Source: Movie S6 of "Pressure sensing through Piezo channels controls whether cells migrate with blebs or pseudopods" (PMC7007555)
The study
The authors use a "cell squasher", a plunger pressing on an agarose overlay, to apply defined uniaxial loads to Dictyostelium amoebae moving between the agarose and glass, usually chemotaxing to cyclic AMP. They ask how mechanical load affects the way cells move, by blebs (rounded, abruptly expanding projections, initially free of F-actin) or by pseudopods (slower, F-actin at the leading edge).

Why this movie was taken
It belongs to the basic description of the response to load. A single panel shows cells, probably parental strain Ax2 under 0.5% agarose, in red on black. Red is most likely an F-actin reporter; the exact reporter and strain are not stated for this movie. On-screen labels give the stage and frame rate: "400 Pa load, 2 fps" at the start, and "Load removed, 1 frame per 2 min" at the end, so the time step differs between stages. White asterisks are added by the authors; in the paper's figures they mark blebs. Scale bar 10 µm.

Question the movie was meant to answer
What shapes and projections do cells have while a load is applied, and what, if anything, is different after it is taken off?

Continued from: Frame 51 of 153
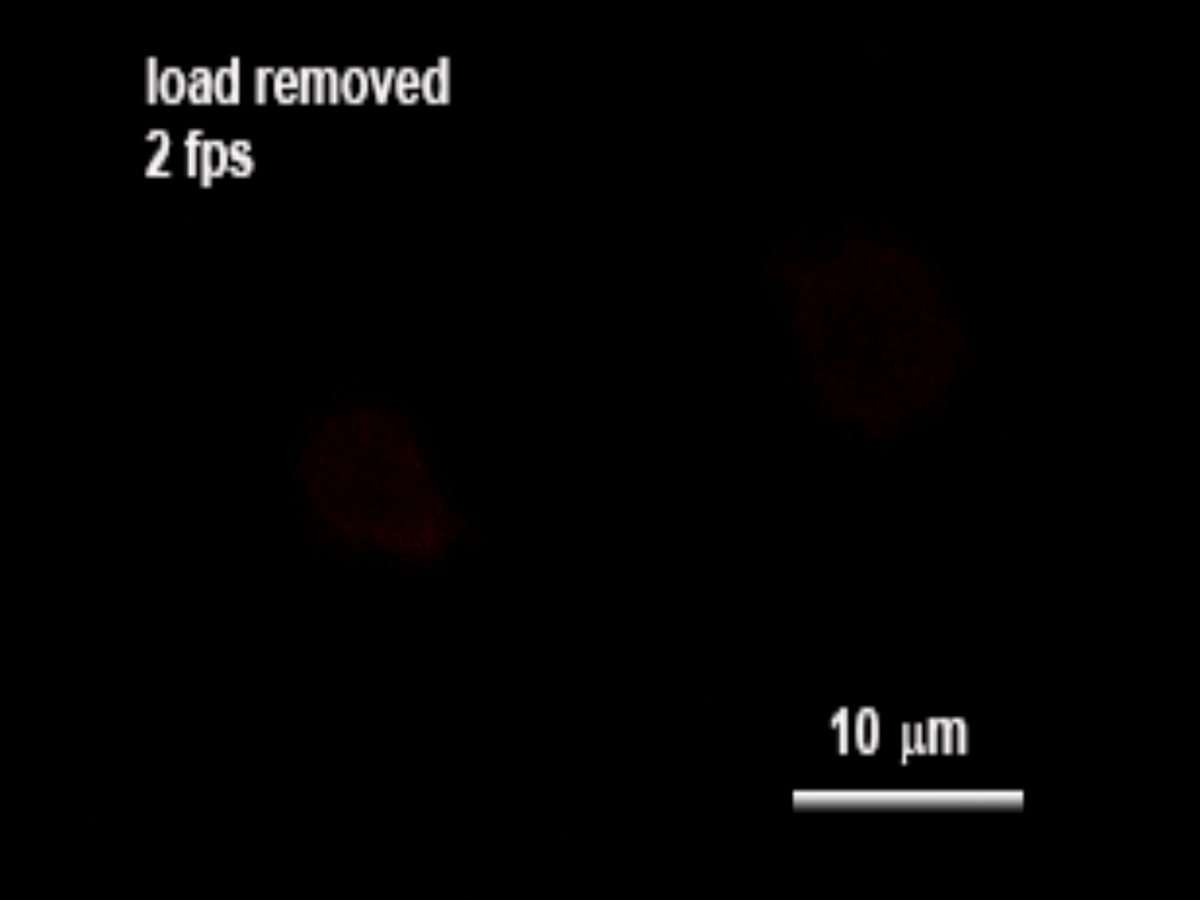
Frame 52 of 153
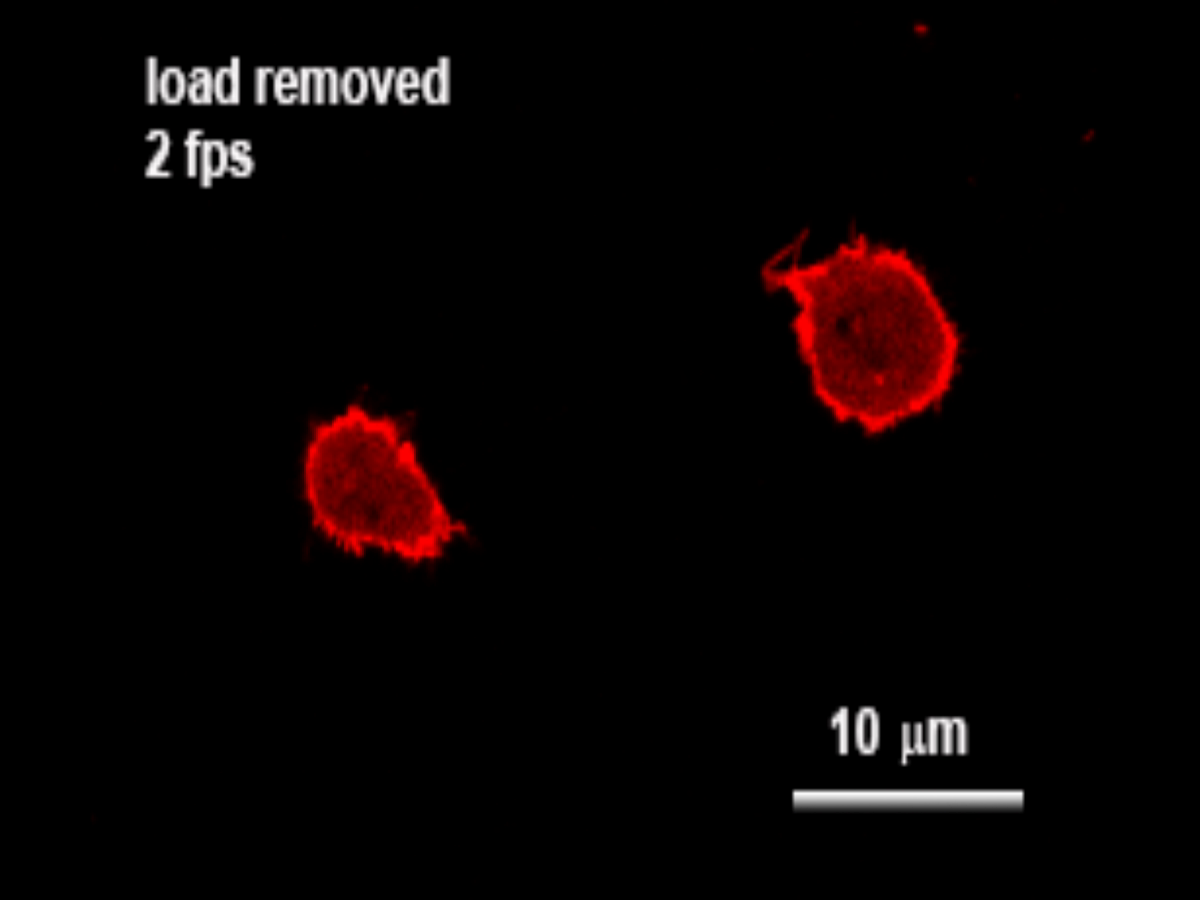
The cells kept their actin cortex through the blackout. Within one frame, rim, cytoplasm and threads all return on nearly the same outlines, too fast for a cortex to be rebuilt, so the return is refocusing. A background speck, dim when last visible, also returns sharp about 7 µm farther along its line, where steady sliding would have taken it. Recording therefore probably did not pause, and overlay or fluid is still moving past at about 5 µm/s.

In focus again, neither cell body has been carried along. A thick, reporter-rich rim encloses dimmer cytoplasm, edged with short spikes, probably small filopodia or retraction fibres, and I see no clear dim, rounded bleb. The upper cell's filopodia remain folded into an open loop, but it now leans over 1 µm farther in the direction of sliding, so the drag I called a brief tug probably continued.

The lower cell's withdrawn flank now has a sharp, smooth rim without its former knobs, and its footprint is about a fifth smaller than just after unloading. That favours genuine retraction or rounding there over my earlier suggestion that the flank had merely peeled out of focus.

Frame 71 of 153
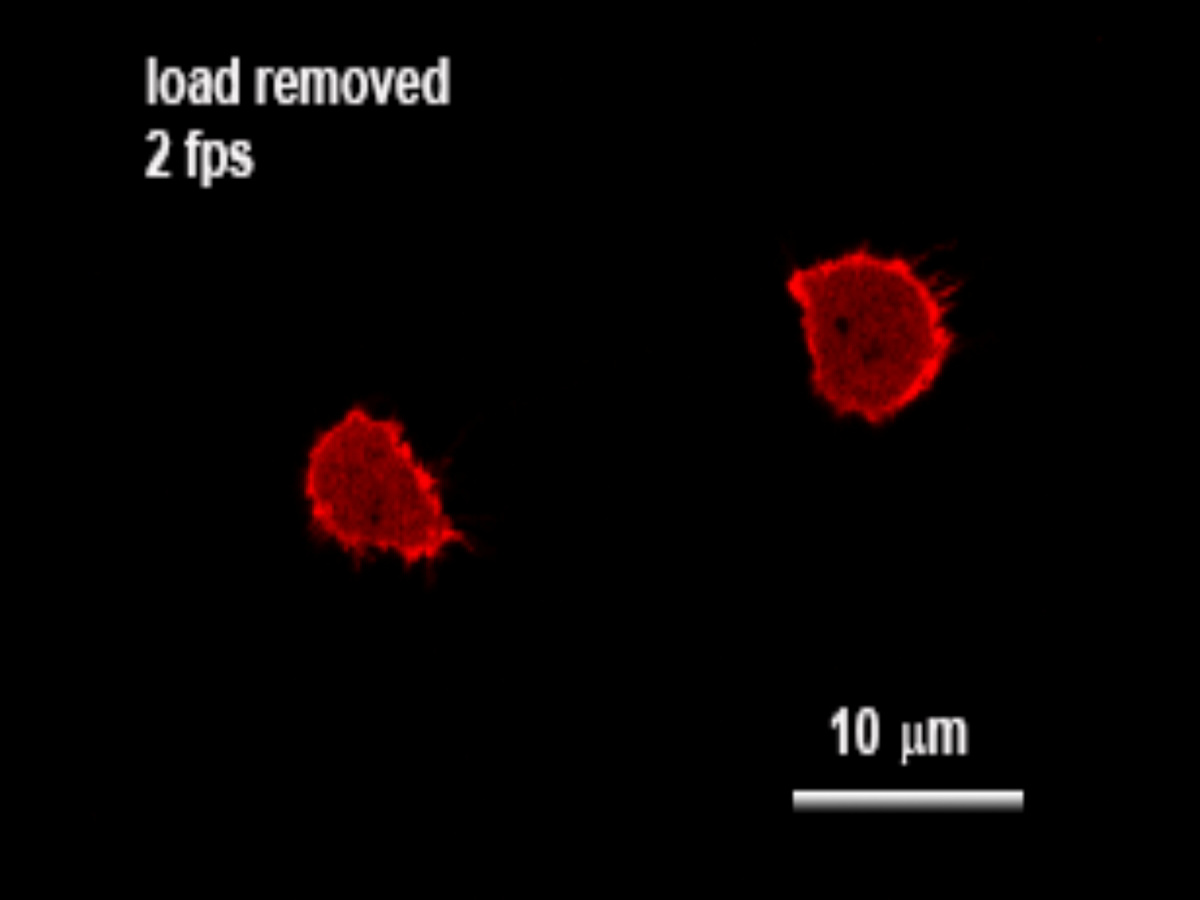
By about 14 s after unloading, both cells bear fine threads on the flank facing the way the background speck slid. In the upper cell the folded loop opposite thins and disappears, while the stub at its base shortens to a reporter-rich point, probably as its actin bundles disassemble and the cortex takes them in. On the facing flank, faint, beaded strands first appear, some reaching several micrometres from the cell, and a tuft about 2 µm long then strengthens at their base.

The long strands run roughly parallel to the slide, and the lower cell has one at the same angle, with another thread at its corner pointing elsewhere. No such strands were there under load. They are therefore probably membrane tethers or retraction fibres drawn out as overlay or fluid moved past, rather than filopodia growing toward a cue, though filopodia bent by flow could look similar. Part of the tuft's strengthening, like the spikes that briefly ring the lower cell, may reflect a change of focal plane.

Neither cell blebs visibly, extends a broad pseudopod or advances.

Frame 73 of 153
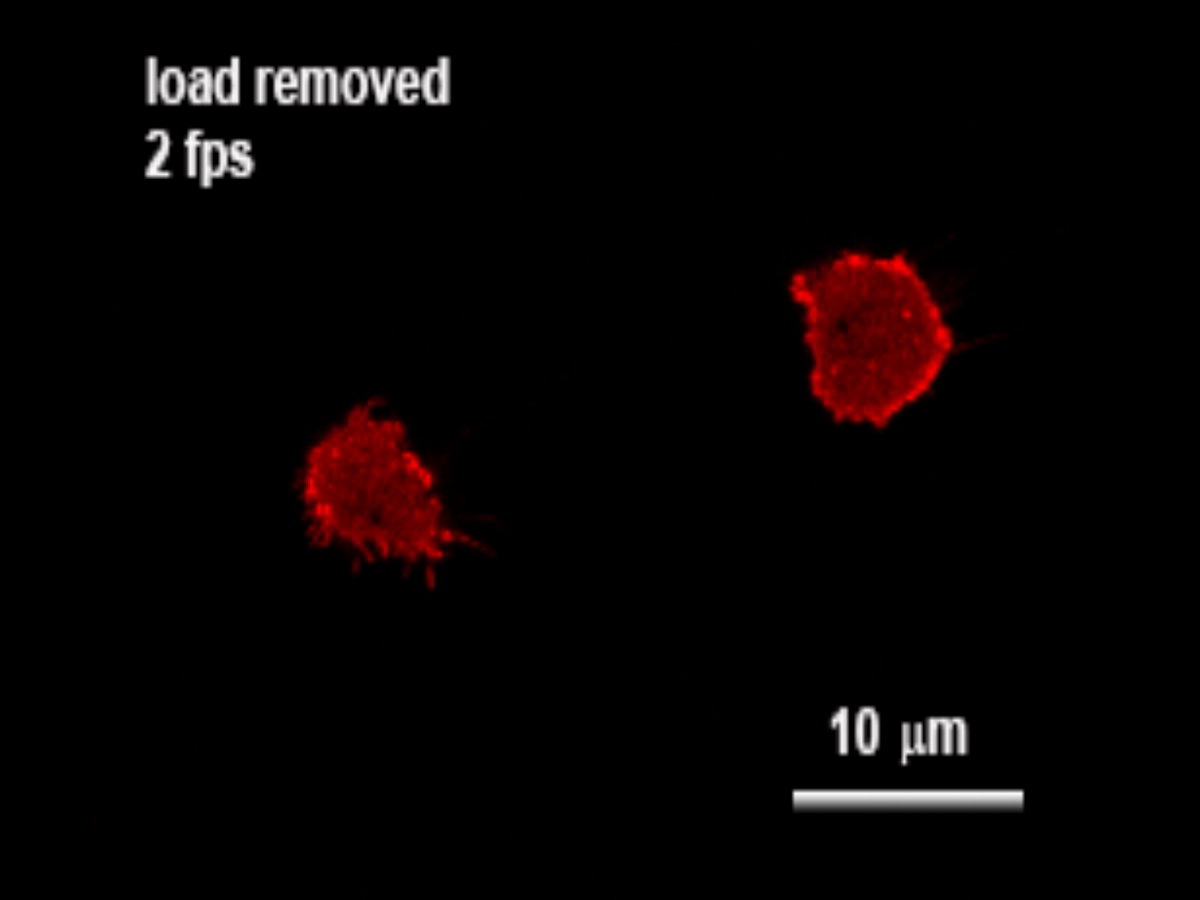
Neither cell makes a new kind of projection in this second. The view has probably slipped toward the glass, showing how the cells are organised at their base. The lower cell's rim gives way to a grainy surface with fine spikes around much of its edge, and reporter spots appear beneath the upper cell. Nearly all of this happens in one frame and then holds, too abrupt and too widespread for filopodia growing individually.

The lower cell's sharpest spikes, up to about 2 µm long, therefore probably lie close to the glass, as filopodia or retraction fibres. If attached, they could help explain how the cells resisted the sliding overlay. The spots could be actin foci at adhesion or endocytic sites.

The upper cell's tuft dims as one thread at its lower end becomes clearer, so these threads probably lie at different heights, and part of the tuft's earlier strengthening was probably a change of plane. Neither cell visibly blebs or advances.

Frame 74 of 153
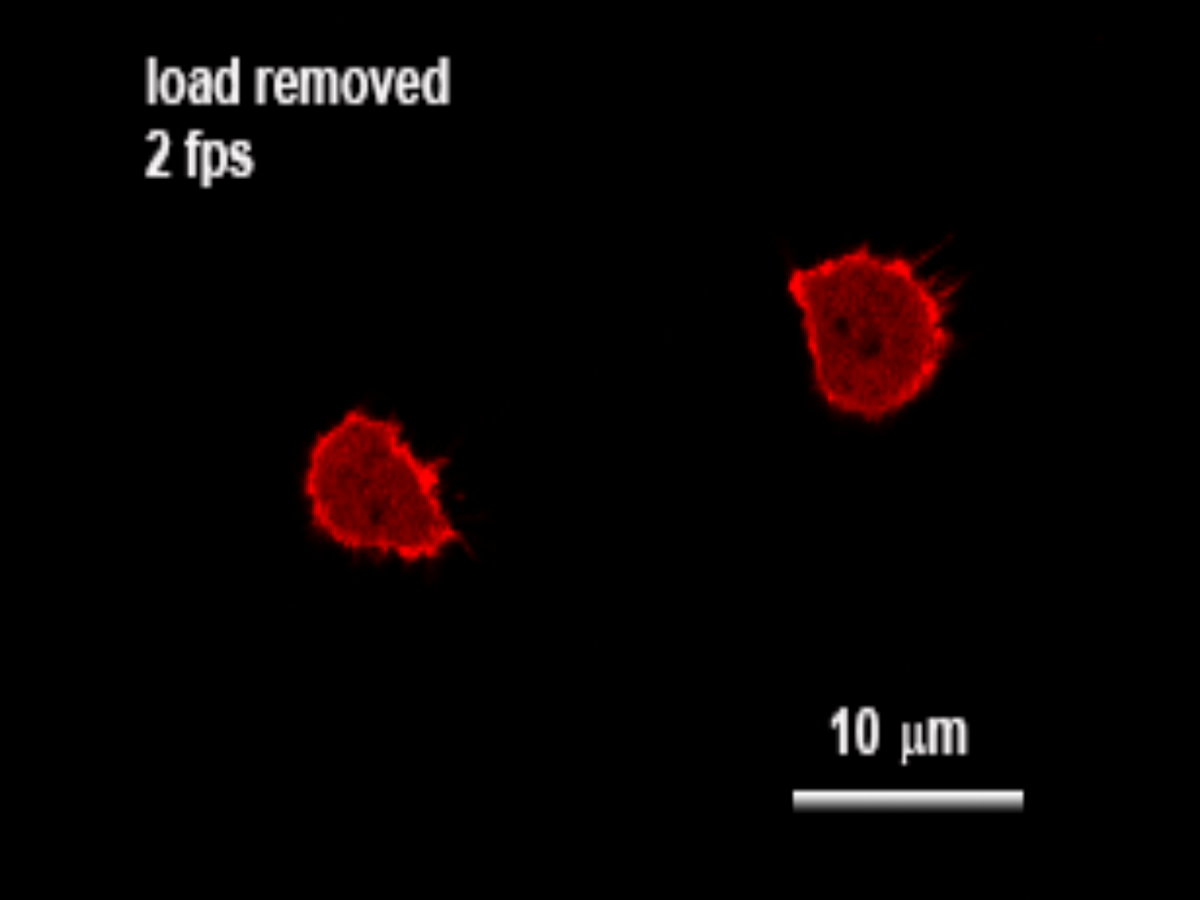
Neither cell has remodelled its actin here. The view has probably returned from near the glass to mid-height, since in one frame both regain a continuous, reporter-rich cortex around smoother cytoplasm, and the upper cell's dark probable nucleus or vacuoles reappear. Rebuilding a whole cortex in half a second is implausible.

The return shows how the cells' projections are layered. The lower cell's basal spikes nearly vanish and the upper cell's reporter spots disappear, supporting a position near the glass for both. The upper cell's tuft comes back, with threads up to about 2 µm long, so it was not resorbed and probably lies higher up. The lower cell has a similar, reporter-rich point with a short thread on the same side, at a level the previous plane probably missed. Filopodia-like threads thus occupy more than one height, perhaps touching both glass and overlay. Neither cell shows a clear bleb or broad pseudopod, and neither moves.

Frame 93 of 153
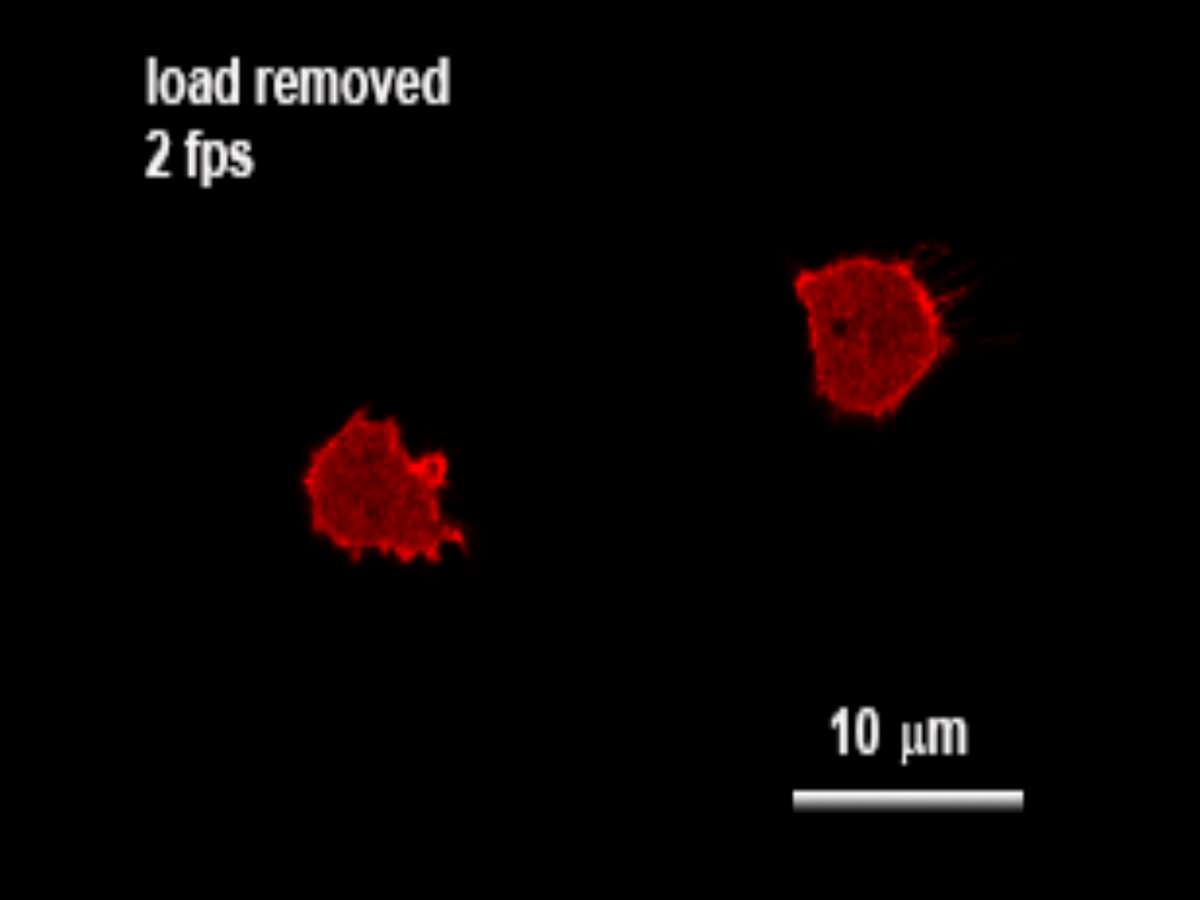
The lower cell builds an actin-rich projection that hollows into a ring, perhaps a small endocytic cup closing. Its short point first thickens into a reporter-rich knob, opens into a two-pronged tip, and after several seconds becomes a loop about 1.4 µm across with a dim centre. A bleb would normally balloon out dim and gain cortex afterwards; here actin comes first. Two curling ruffles, or a section through a hollow knob, could look similar, and I cannot see anything being taken inside.

The upper cell extends a thread about 2 µm long from its old stub, then largely loses it within roughly 6 s while its nearby dark spots stay visible, which favours filopodial turnover over focus drift. In the opposite tuft, the uppermost thread, straight at first, doubles back into a hairpin and then a rounded loop about 1.5 µm long. If it is a tether, it has probably slackened; a faint neighbour still reaches about 3 µm. The flank below looks straighter, possibly as cortical tension pulls between anchored corners. Late fading of dark spots in both cells suggests slight drift toward the glass, so the finest changes are uncertain. Neither cell advances.

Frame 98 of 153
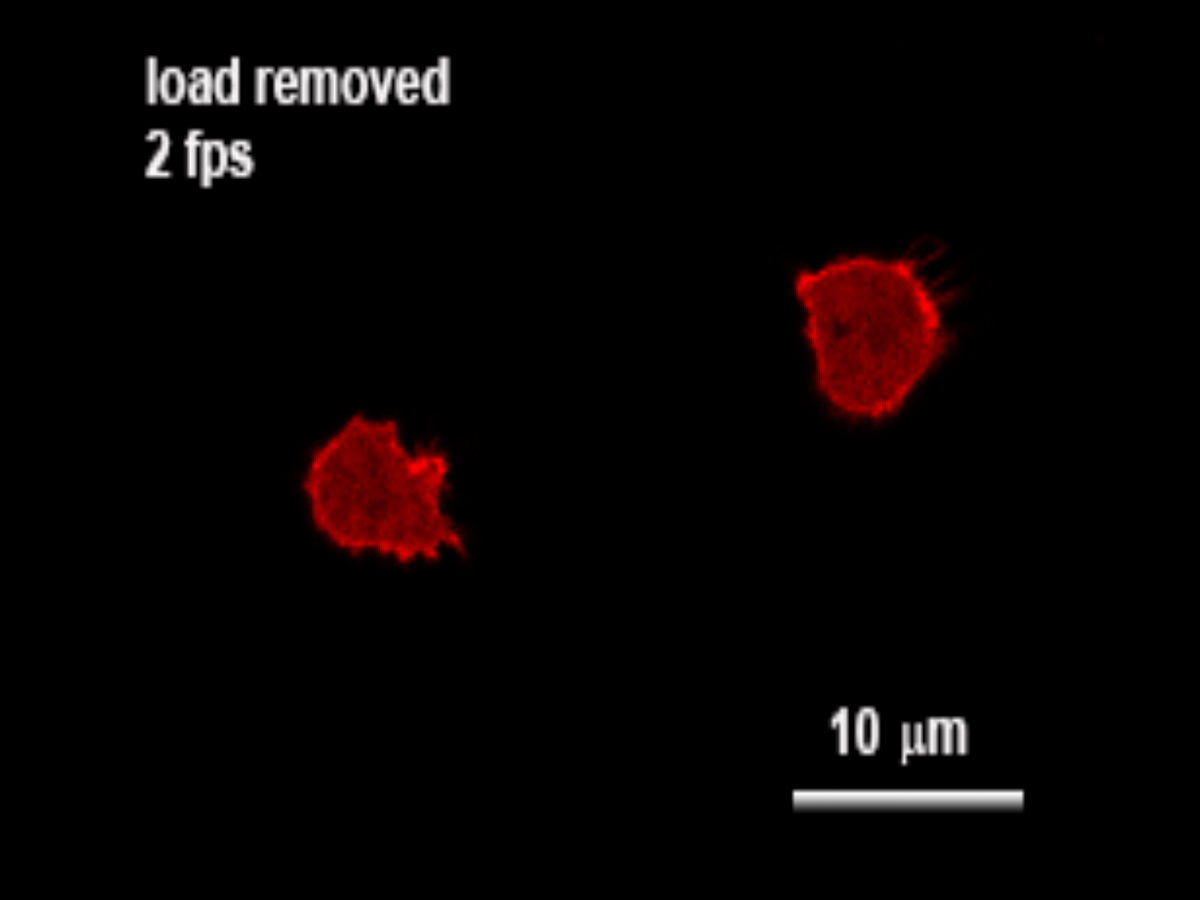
The lower cell's actin-rich ring loses its closed outline over about 2.5 s without visibly becoming an internal vesicle. Its wall becomes uneven, the dim centre shrinks and opens toward the outer side, and a few faint hair-like spikes under 1 µm long stand on its edge. A small cup that had closed would probably leave a round, actin-coated compartment that moved inward, so this weakens my endocytic reading. A curling ruffle that unfolds and bears short filopodia fits better, though a slightly different section through a hollow knob could look the same.

Elsewhere the fine threads fade. The upper cell's long, faint filopodium largely disappears, its tuft looks shorter, and some of the lower cell's spikes blunt. Because the dark spot in the upper cell also blurs slightly, focus may account for part of this. The upper cell's straightened flank rounds out again, so my suggestion of tension between anchored corners is weaker. Neither cell blebs visibly or advances.

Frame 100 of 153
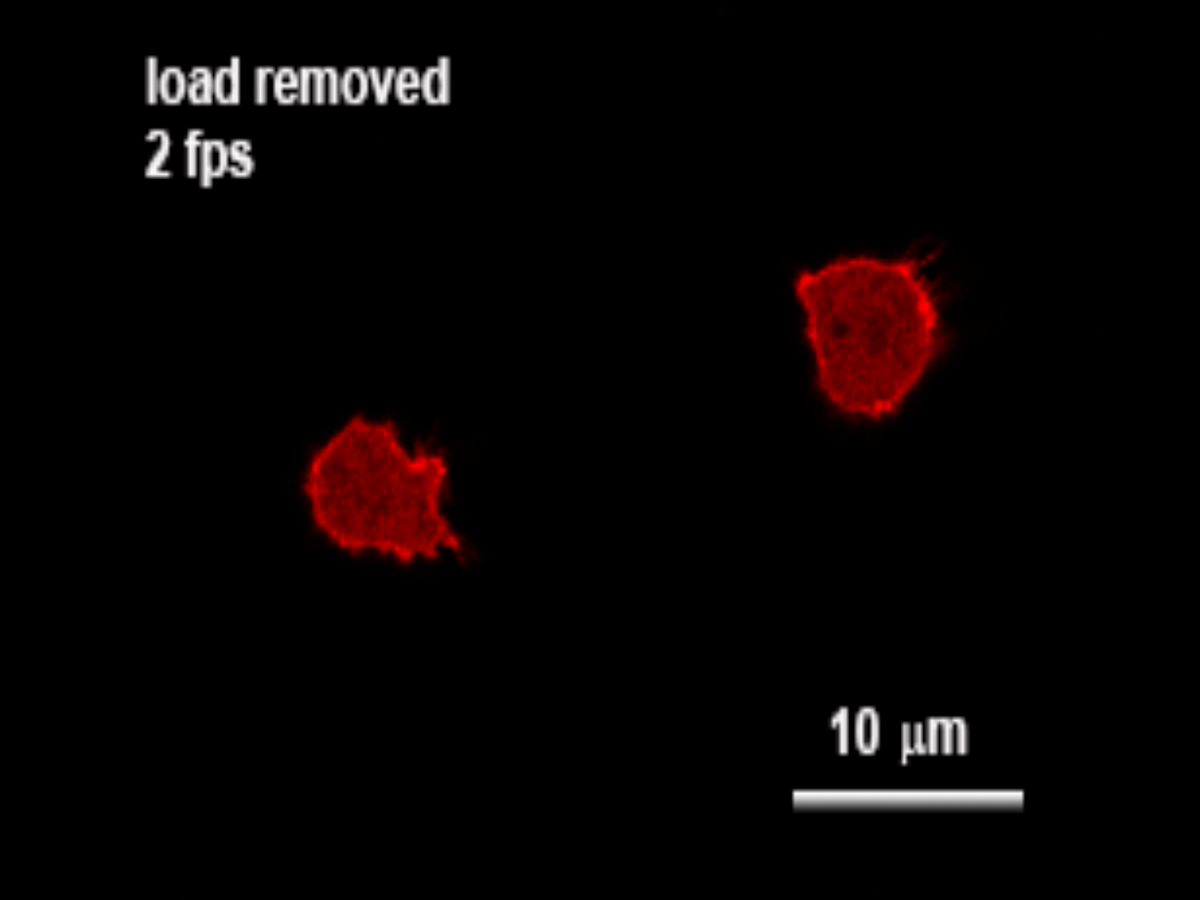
The cells probably keep their shape here, while the view visits a higher level for one frame and returns, revealing how they are built in depth. For that frame both bodies look smaller and smoother, and the upper cell shows a dark oval about 2 µm long, probably its nucleus, in place of the small dark spot, perhaps a vacuole. Half a second later the original outlines and spot are back, too closely matched for a real contraction and recovery.

The upper cell therefore narrows upward, as a cell domed on the glass would, but its reporter-rich corners are present at both levels. Its flanks look straighter higher up, so the straightening I attributed to tension was probably a change of plane.

Back at the original level, the lower cell's former ring has become a thin-walled flap with cytoplasm inside, consistent with an opening ruffle. The upper cell's side filopodia look fainter, although slight defocus could explain that. Neither cell blebs visibly or advances.

